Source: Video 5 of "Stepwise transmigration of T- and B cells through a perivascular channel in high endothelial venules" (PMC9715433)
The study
The authors use intravital confocal microscopy of the surgically exposed popliteal lymph node in anaesthetised mice to study how T and B cells move from the blood across the wall of high endothelial venules (HEVs). This wall has endothelial cells and an outer sheath of fibroblastic reticular cells (FRCs).

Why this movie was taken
It is part of the analysis of where lymphocytes cross the wall, here for B cells at the endothelial layer. B cells from actin-GFP mice (green) were injected intravenously into an actin-DsRed mouse, whose HEV endothelial cells are strongly fluorescent (called red in the caption, magenta in the frames). Anti-ER-TR7 antibody injected into the footpad marks the FRC sheath (blue). Layout: XY plane top left, with lumen and parenchyma labelled; orthogonal sections top right and bottom left, both labelled ZY (the bottom one is probably XZ); colour key bottom right, with the number of the B cell being followed. White lines cross at the position shown in all three views. Stacks of 22 planes, 2 µm apart, were taken every minute; the printed clock runs from 6 to 42 min. Scale bar 10 µm.

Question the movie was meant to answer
Whether, and where along the venule wall, do individual B cells cross the endothelial layer?

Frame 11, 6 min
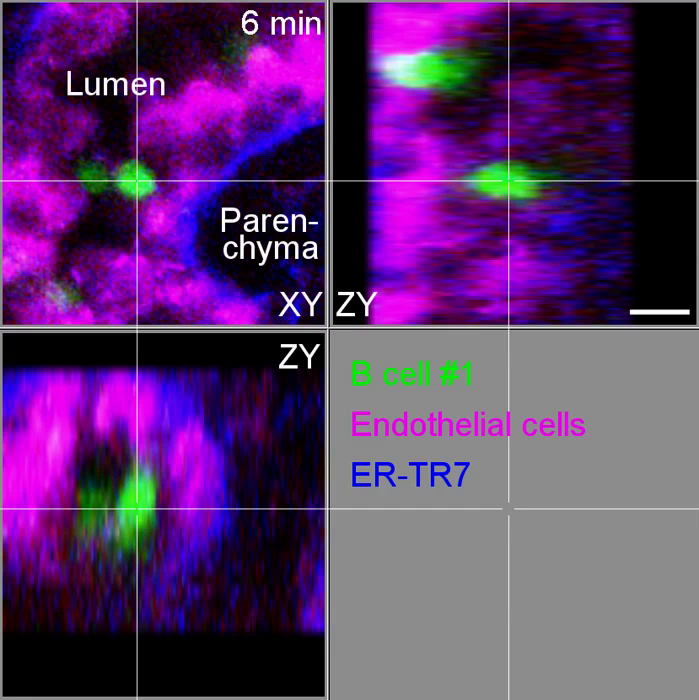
High endothelial venules are the gates through which blood lymphocytes enter a lymph node. Their plump endothelial cells, bright with DsRed, line the lumen, and outside them lies the FRC sheath, marked by ER-TR7, with the parenchyma beyond. From other work, B cells roll on L-selectin ligands, are activated by chemokines such as CXCL13, CCL21 and CXCL12, arrest through integrins, and crawl before squeezing between or through endothelial cells. Leaving the blood therefore means passing two barriers in turn. This movie probes the first: whether, and where, GFP-labelled B cells breach the endothelium.

At 6 min, B cell #1 is still on the luminal side, probably adherent. In cross-section it lies in the dark lumen against the endothelial face nearest the labelled parenchyma, with endothelium and then ER-TR7-positive sheath still between it and the tissue. It is compact and round in plane, about 6–7 µm across, with no visible protrusion into the wall; its stretch along depth is largely optical blur, so it need not mean the cell has polarised. A dimmer B cell sits beside it in the lumen, and others overlap endothelial signal elsewhere, where this single frame cannot separate crossing from lying against the wall. Arrest itself can be judged only from later frames.

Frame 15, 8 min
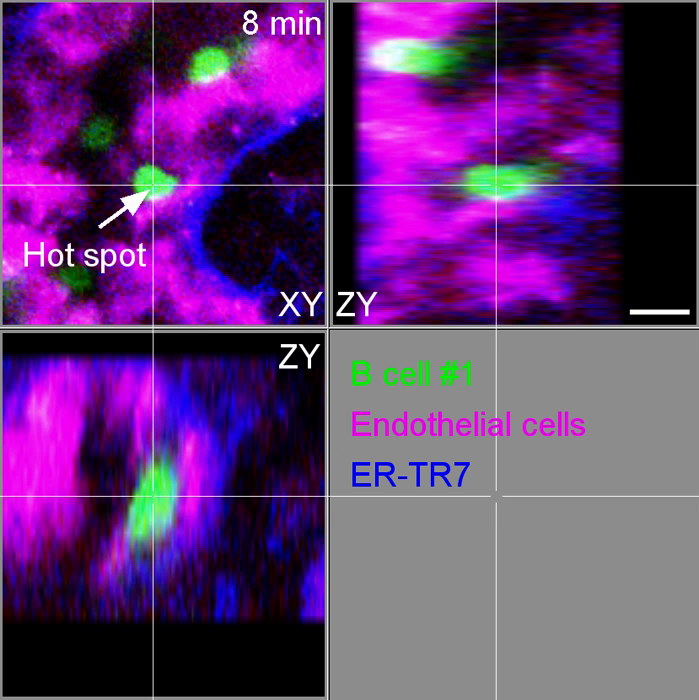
B cell #1 now seems to be moving from adhesion into entry of the endothelial layer. Between 6 and 8 min it shifts about 3 µm toward the sheath, of which the sheath itself shares about 1 µm, so most of the advance is the cell's own. Its round outline becomes angular, with a blunt point facing the sheath, and by 8 min DsRed signal borders it more closely and overlaps its wall-facing edge. Part of the cell is therefore probably pushing in, though axial blur could also produce overlap. Endothelium still separates it from the ER-TR7 layer, so it has not crossed.

The dim neighbour, if the same cell, travels about 7 µm along the lumen, consistent with crawling, while #1 barely moves along the wall. Integrin anchorage and actin-driven protrusion probably underlie this, but the route between or through endothelial cells is unresolved. A second bright B cell appears in this plane at 8 min, on the lumen side about 23 µm farther along, with its wall-facing edge already overlapping DsRed. The authors mark #1's site a "hot spot", a preferred exit site; one cell cannot show that, so later B cells must use it too.

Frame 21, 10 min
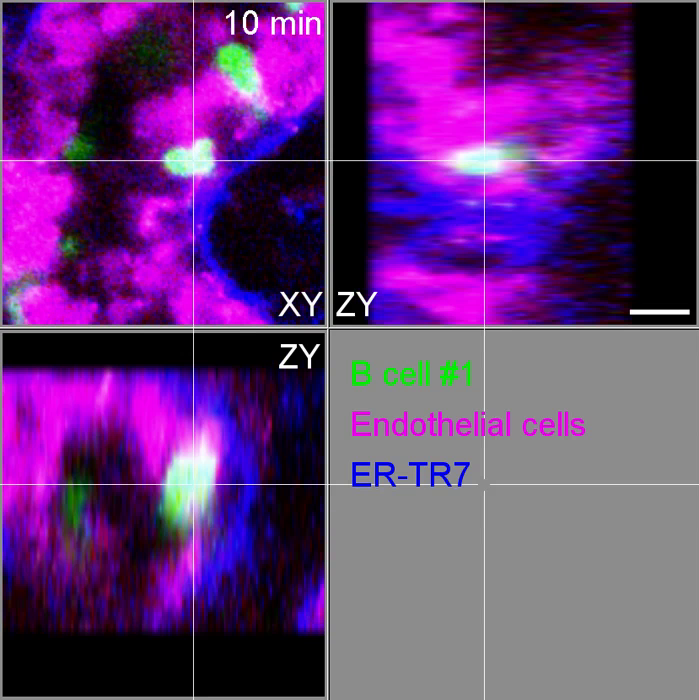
B cell #1 is now squeezing into the endothelial layer, which strengthens the reading of entry at 8 min. Over two minutes it advances several micrometres toward the ER-TR7 sheath, far more than the surrounding wall shifts. DsRed overlap appears first on its sheath-facing side and by 10 min covers most of the cell. Because a B cell displaces endothelial cytoplasm, this overlap probably means endothelium now surrounds it closely, with optical blur mixing the signals. Its outline has become two-lobed along the lumen-to-sheath direction. That fits a cell pushing through a tight gap, probably with actin-driven protrusion in front and myosin contraction behind, although a between-cell or through-cell route is unresolved. Its rear still borders the lumen and the sheath lies ahead, so crossing is incomplete.

About 17 µm away, another B cell changes from round to tapered, its DsRed-overlapped tip pointing toward the sheath. It may be entering at a separate site, so the "hot spot" need not be the only one.

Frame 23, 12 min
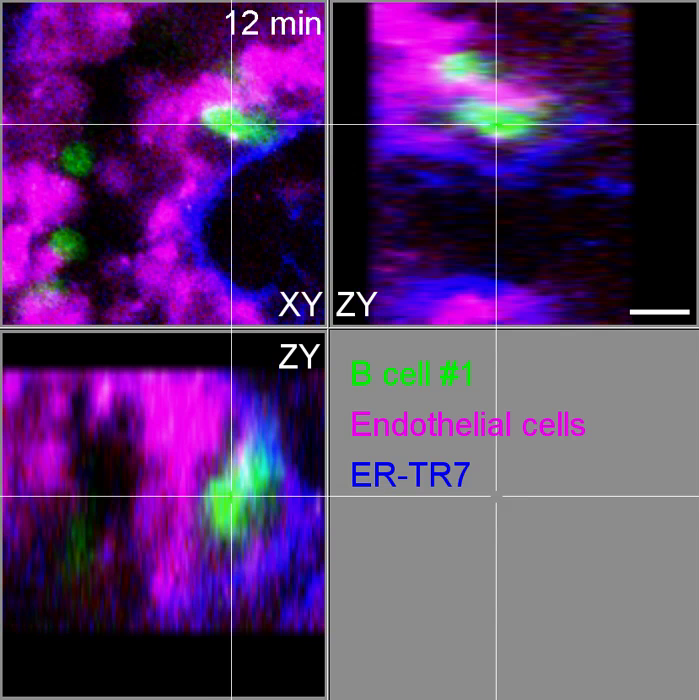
B cell #1 appears to be leaving the endothelium and entering the narrow space beneath it. At 11 min it has shifted about 4–5 µm, mostly along the wall, with a DsRed band still between it and the sheath. By 12 min it is elongated toward the sheath, and most of its signal has lost DsRed overlap. Only its rear still overlaps endothelium, so its body has probably cleared the cell layer. ER-TR7 signal persists outside it, so the second barrier is uncrossed.

The tapered B cell becomes two-lobed at 11 min, as if its bulk is passing through a constriction, although two overlapping cells could look similar. Its leading lobe reaches the sheath close to where #1 emerges a minute later. That weakens my suggestion of a separate exit: their paths converge, perhaps at a gap already opened. The elongated signal at 12 min may therefore include both cells. Meanwhile two dim B cells remain round along the opposite luminal wall, so adhesion alone does not guarantee prompt crossing.

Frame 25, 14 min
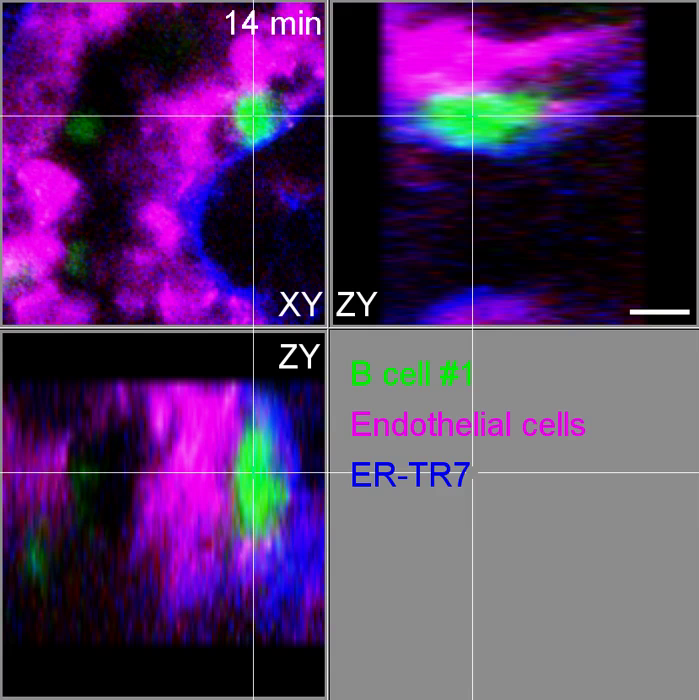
B cell #1 has now very probably crossed the endothelium and lies in the pocket between it and the FRC sheath. At 13 min GFP lies against ER-TR7 signal, with a faint trail still overlapping DsRed. By 14 min only about a tenth of its outline overlaps strong DsRed, compared with all of it at 10 min. Both sections now place it between endothelium and ER-TR7, so one angle's blur is unlikely to explain this. The apparently unbroken endothelium behind it suggests the gap has closed, though a small opening would be unresolved. The ER-TR7 rim remains outside: the second barrier still holds.

The pocket may hold two B cells. At 12 min a second GFP signal sat luminal to #1 across a DsRed band; by 14 min it is no longer separate. The GFP body is then about 10 by 7 µm in plane, nearly twice the area of a single round B cell here, and about 20 µm deep, compared with 13 µm for #1 at 6 min. Axial blur contributes to the depth, and a flattened single cell remains possible. One dim luminal B cell, if the same cell, moves about 5 µm along the wall, consistent with crawling. The other's fading may reflect the changed imaging plane.

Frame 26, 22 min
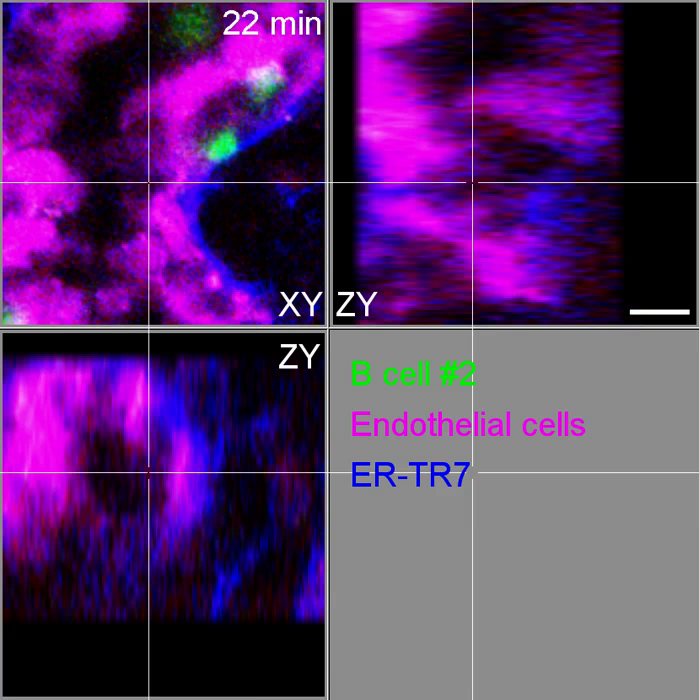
The movie now turns to B cell #2, but at 22 min its crossing has not visibly begun. The marked point is on the luminal side of the wall, within about 1 µm in plane of where #1 was marked entering at 8 min and about 4 µm shallower. It holds no GFP in any view, and DsRed-positive endothelium and then ER-TR7 sheath lie beyond it. It may mark where #2 will arrive, so #1's entry patch is empty now and reuse of the "hot spot" has yet to be shown.

Nearby, one compact B cell lies against the inner face of the sheath, about 7 µm along it from #1's last position. It could be #1 crawling beneath the endothelium, but the eight-minute gap and a shift in depth leave its identity uncertain. About 13 µm away, another GFP signal overlaps DsRed, so that cell may still be within the endothelium. The dark space between endothelium and sheath could be a pocket holding unlabelled lymphocytes. No GFP-positive cell appears beyond ER-TR7 in this plane, consistent with B cells pausing before the second barrier.

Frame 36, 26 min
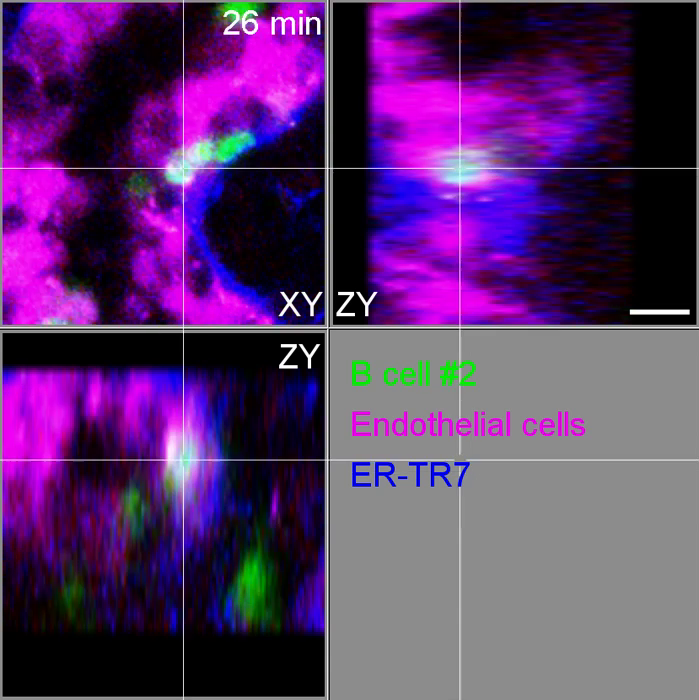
B cell #2 is now entering the endothelium at the point marked at 22 min, which confirms that the mark anticipated its arrival. The site is still empty at 23 min. At 24 min #2 is already there, round, about 7 by 6 µm, on the luminal face and nearly free of DsRed overlap. By 25 min it is pointed, with DsRed overlapping its sheath-facing part, and by 26 min it is 4–5 µm farther toward the sheath and overlapped almost throughout. Arrival and entry therefore fit within about three minutes, probably driven by integrin adhesion and actin protrusion.

The authors again label the site a "hot spot". Allowing for drift, #2's mark at 25 min lies within about 1 µm in plane, though about 6 µm in depth, of #1's entry mark at 8 min, so a second B cell is using nearly the same patch of wall.

The subendothelial B cell elongates along the sheath by 25 min, and at 26 min a nearly continuous GFP chain, about 16 µm long, links it to #2. This could be #2 reaching into the same pocket or cells touching end to end. A dim B cell lies on the luminal side behind #2, possibly a follower. Deep in the sections at 25–26 min, another GFP-positive cell lies well outside the ER-TR7 sheath, so at least one labelled B cell is already in the parenchyma.

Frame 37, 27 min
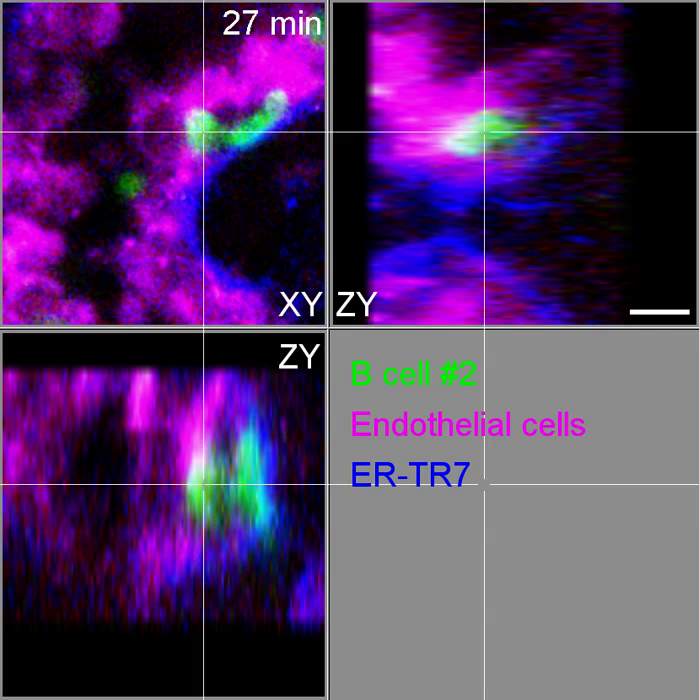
B cell #2 is pushing out of the endothelium on its sheath side and joining B cells in the pocket beneath it, but much of it is still in the layer. Within a minute it advances about 7 µm, while the wall shifts far less. Its near-complete DsRed overlap falls to about two-thirds of its outline, strongest on the luminal side and weakening toward the sheath, and in section its deeper part is freer of overlap. That suggests its rear is still leaving the endothelium, as #1's did at 12 min. The speed fits a gap that is already open or easily reopened, though this frame cannot show one.

The chain seen at 26 min now resolves into separate GFP bodies in cross-section, favouring cells touching end to end, though a thin bridge still joins them in plane. The GFP along the ER-TR7 layer is about 12 µm long. It may be one stretched cell crawling beneath the endothelium, or two cells: its far tip overlaps DsRed, close to where a separate DsRed-overlapped GFP signal lay at 25 min. No GFP in this pocket has passed the sheath here, and the dim luminal B cell has not followed.

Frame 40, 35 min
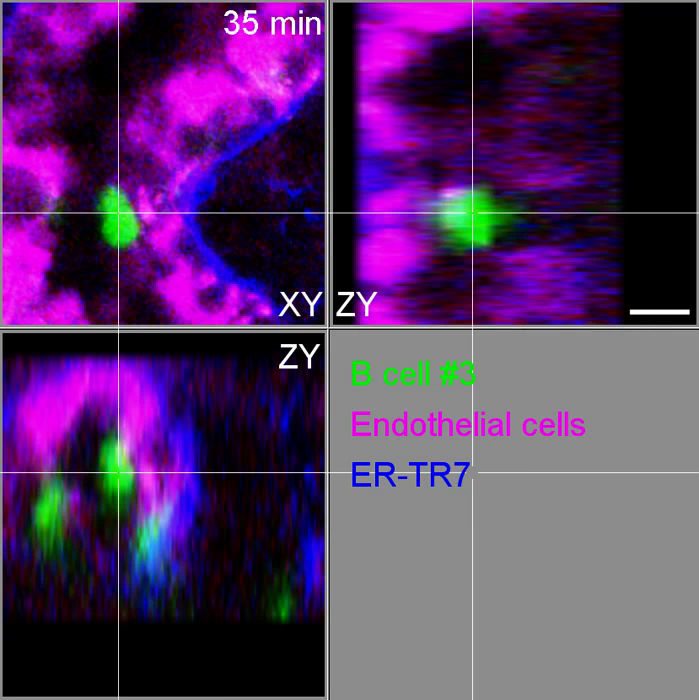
B cell #2 is still only partly clear of the endothelium at 28–29 min. The bridge to its neighbour is gone at 28 min, supporting cells touching end to end rather than one stretched cell. By 29 min #2 is followed in a section about 6 µm deeper and moves only 1–2 µm in plane. Its DsRed signal falls, but so does that of the surrounding endothelium at this depth; relative to the wall, its overlap stays near 60%, compared with about 20% for #1 at 14 min. Its crossing is therefore probably advanced but not shown to be complete. Two more GFP bodies appear on its sheath side in section, so up to three B cells may lie in or beyond the pocket. The deeper one sits at the outer edge of ER-TR7 signal and could be passing the sheath.

At 35 min the movie turns to B cell #3, on the luminal side. The GFP body at the mark is about 10–11 by 6 µm and faintly two-lobed, with about 1.6 times the area of a single round B cell. It could be one crawling cell or two cells touching. Only a small wall-facing edge overlaps DsRed, so it is probably adherent but has not entered. It lies near where the dim luminal cell was at 29 min, but six minutes are missing and the section is about 8 µm shallower. Deeper along the same wall, GFP overlaps ER-TR7, consistent with a B cell still held at the sheath. A faint GFP signal lies beyond the sheath, but its origin is unknown.

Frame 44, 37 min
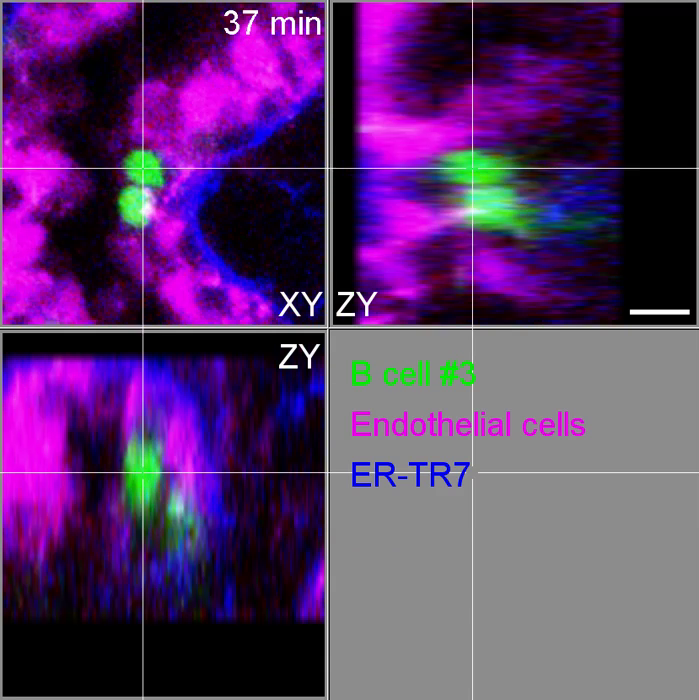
B cell #3 is moving along the vessel wall, but it is still on the luminal side and has not visibly begun to enter. From 35 to 36 min it travels about 4–7 µm, mostly along the wall, then only 2–3 µm more by 37 min, part of that tissue drift. The lower figure applies if the 35 min body was two touching cells and #3 its leading lobe. This fits integrin-based crawling that slows toward arrest, so the adhesion I inferred at 35 min was not firm arrest. In section, the lumen lies on one side of #3 and DsRed, then ER-TR7, on the other. Only about an eighth of its outline overlaps strong DsRed, so it is lying against the endothelium rather than in it.

A second B cell now touches #3, and its sheath-facing edge overlaps DsRed strongly, so it may be starting to enter. At 36 min it was only a faint trail in plane, but the section shows a second GFP body just deeper than #3. It may therefore have been beside #3 throughout, moving with it from the larger body at 35 min, though the two cells' identities could be swapped. Such clustering suits a shared exit site but does not prove it.

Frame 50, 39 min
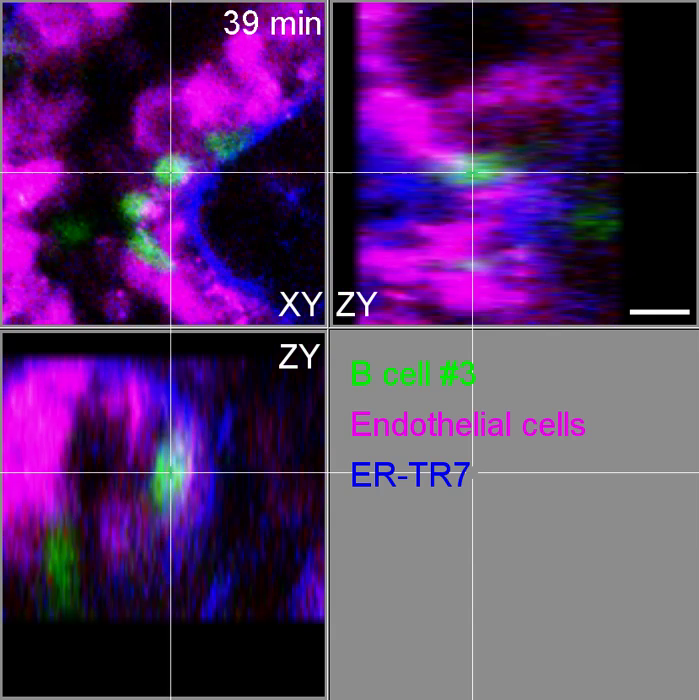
B cell #3 is now pushing into the endothelium. By 38 min it has advanced about 4 µm toward the sheath while the wall barely shifts, and DsRed overlaps its leading edge. Over the next minute it advances less than 1 µm, yet the overlap spreads from about half to three-quarters of the cell. Its luminal side stays the freest, so crossing is incomplete. This fits a bulky cell body, possibly its nucleus, slowing in a tight gap, although blur could add to the overlap.

The neighbour stays behind as #3 advances, so they are not entering in step. GFP there lengthens at 38 min and forms two bodies by 39 min, probably the neighbour plus another B cell; both partly overlap DsRed, consistent with queuing or entering.

About 10 µm from #3, a B cell appears between endothelium and ER-TR7 and shifts slightly along the sheath. It probably crossed earlier. The authors call #3's entry point a "hot spot". Allowing for drift, it lies within about 2–3 µm in plane and 2–4 µm in depth of the marks for #1 at 8 min and #2 at 25 min. Three B cells thus enter at a patch smaller than one cell's width in plane, although reuse of one exact opening stays unproven.

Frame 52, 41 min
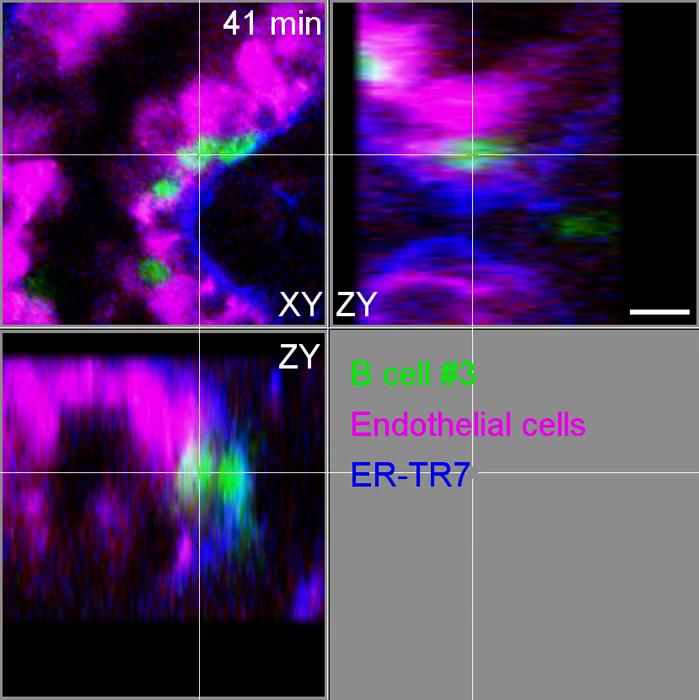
B cell #3 is now emerging beneath the endothelium, with its rear probably still held in the cell layer. At 40 min it has barely advanced, yet DsRed overlaps nearly all of it, which fits the slow passage through a tight gap suspected at 39 min. By 41 min it jumps about 4–5 µm while the nearby wall shifts little, and its leading part loses the overlap. Slow squeezing then quick release would suit a nucleus clearing the constriction, though no nucleus is labelled.

#3 now meets the B cell already lying along ER-TR7. Cross-section separates two GFP bodies, so they probably share the pocket, as #2 and its neighbour did, and the sheath still confines them.

A probable follower, faint at 40 min, appears at 41 min in the wall about 3–4 µm from #3's former position, strengthening the case for a shared site. The other candidate rounds up and moves away along the wall, so I was too quick to suggest both were queuing.

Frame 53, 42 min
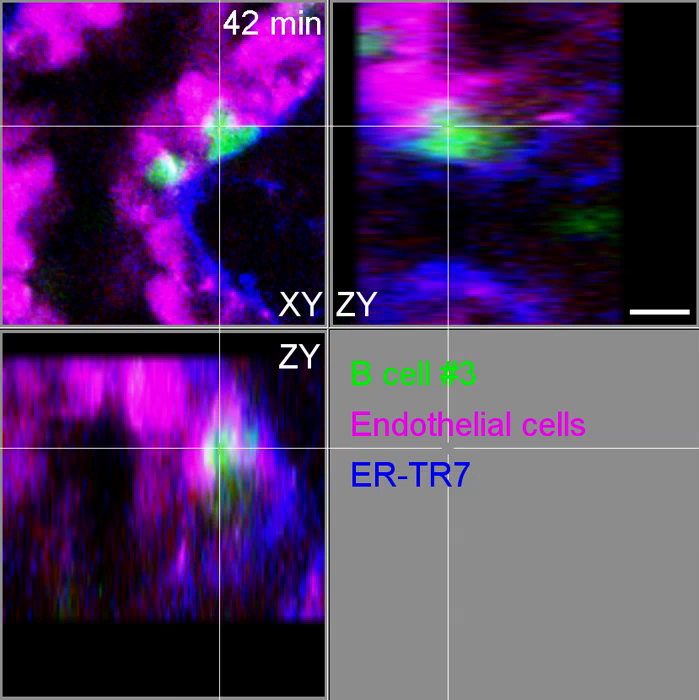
B cell #3 is probably sliding beneath the endothelium and packing against the B cell already in the pocket, but its rear may still be in the cell layer. The marked point shifts about 6 µm, mostly along the wall, and about 4 µm in depth. The two GFP bodies now form one blunt wedge, so which part is #3 is uncertain. The wedge's sheath-facing part is nearly free of DsRed, while its luminal edge overlaps DsRed strongly in section. That renewed overlap could be blur from an overlying endothelial cell, but it weakens the clean, quick release I proposed at 41 min. ER-TR7 still bounds the wedge, so the sheath has not been crossed.

The follower, about 3 µm farther along, now overlaps DsRed over much of its body, consistent with entry behind #3. It lies within about 2 µm in plane of where #3 was marked entering at 38 min, so it may be a fourth B cell using this patch. Across the movie, this succession of B cells supports local, repeated exit followed by gathering beneath the endothelium. Drift and missing minutes leave reuse of one exact opening unproven.

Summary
High endothelial venules let blood lymphocytes into the lymph node through two successive barriers: endothelium, then the FRC sheath. From other work, selectin-mediated rolling, chemokine signals and integrin adhesion bring B cells to arrest, and they crawl before migrating through (PMC8487881). Here B cell #1 lies on the luminal wall at 6 min, enters the endothelium around 8–10 min, and is very probably beneath it by 14 min. B cell #2 arrives between 23 and 24 min and is overlapped by DsRed almost throughout at 26 min. From 27 min its sheath-facing part emerges, but about two-thirds of it still overlaps DsRed at 29 min. B cell #3 crawls along the wall at 35–37 min, pushes in at 38–40 min, and is emerging beneath the endothelium at 41–42 min, though its rear may still be in the layer. Cells gather between endothelium and ER-TR7-positive sheath, sometimes touching others. No followed cell visibly passes the sheath, although another labelled B cell already lies beyond it at 25–26 min. At 42 min another B cell appears to be entering behind #3.

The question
Largely yes for where, partly for whether. #1 very probably crosses the endothelium (6–14 min). #2 (24–29 min) and #3 (37–42 min) enter it and begin to emerge, but are not shown fully clear. All three enter the same short stretch of wall beside the labelled parenchyma. Compare the marked entry points at 8, 25 and 38 min: allowing for drift they lie within about 3 µm of each other in plane, less than one cell's width, and within about 6 µm in depth. The follower at 42 min lies in the same patch in plane. This supports the authors' "hot spot", and in other HEV studies lymphocytes also follow each other through discrete "exit ramps" (PMC8487881). Reuse of one exact opening is not shown, because blur, drift and missing minutes limit precision. The followed cells were also selected from one venule, so the movie cannot show that this region is used more often than chance.

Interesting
1. B cells gather beneath the endothelium (26–29 and 41–42 min). Naive lymphocytes elsewhere also pause in HEV pockets, often several together (PMC6581778), so this may be a waiting area, or the sheath may be the slower barrier. The delay need not be long: the authors' companion movie of B cells at the sheath matches this recording, turned by about 45°, and follows other B cells through the sheath around 23 and 29 min. Gathering is fairly certain, its cause is not. Longer tracking could measure dwell time, and FRC ablation or CXCL13 blockade could test what limits exit.

2. B cell #3 slows while overlapped by DsRed (38–40 min), then jumps 4–5 µm. Its nucleus may limit passage; in another node, endothelial pores averaged about 3 µm and stayed open 3–4 min (PMC6581778). Confidence is low: this is one cell, sampled each minute, and overlap at 42 min makes release less clear. Nuclear-labelled B cells, faster imaging and myosin II inhibition would test it.

3. Rounded dark spaces lie within the wall near the sheath at 26 min. They could be pockets of unlabelled lymphocytes, so the "hot spot" may also serve the host's own cells, or they could be parts of endothelial cells with little DsRed. Confidence is low. Labelling host B and T cells, with electron microscopy of the same site, would identify the contents and the crossing route.

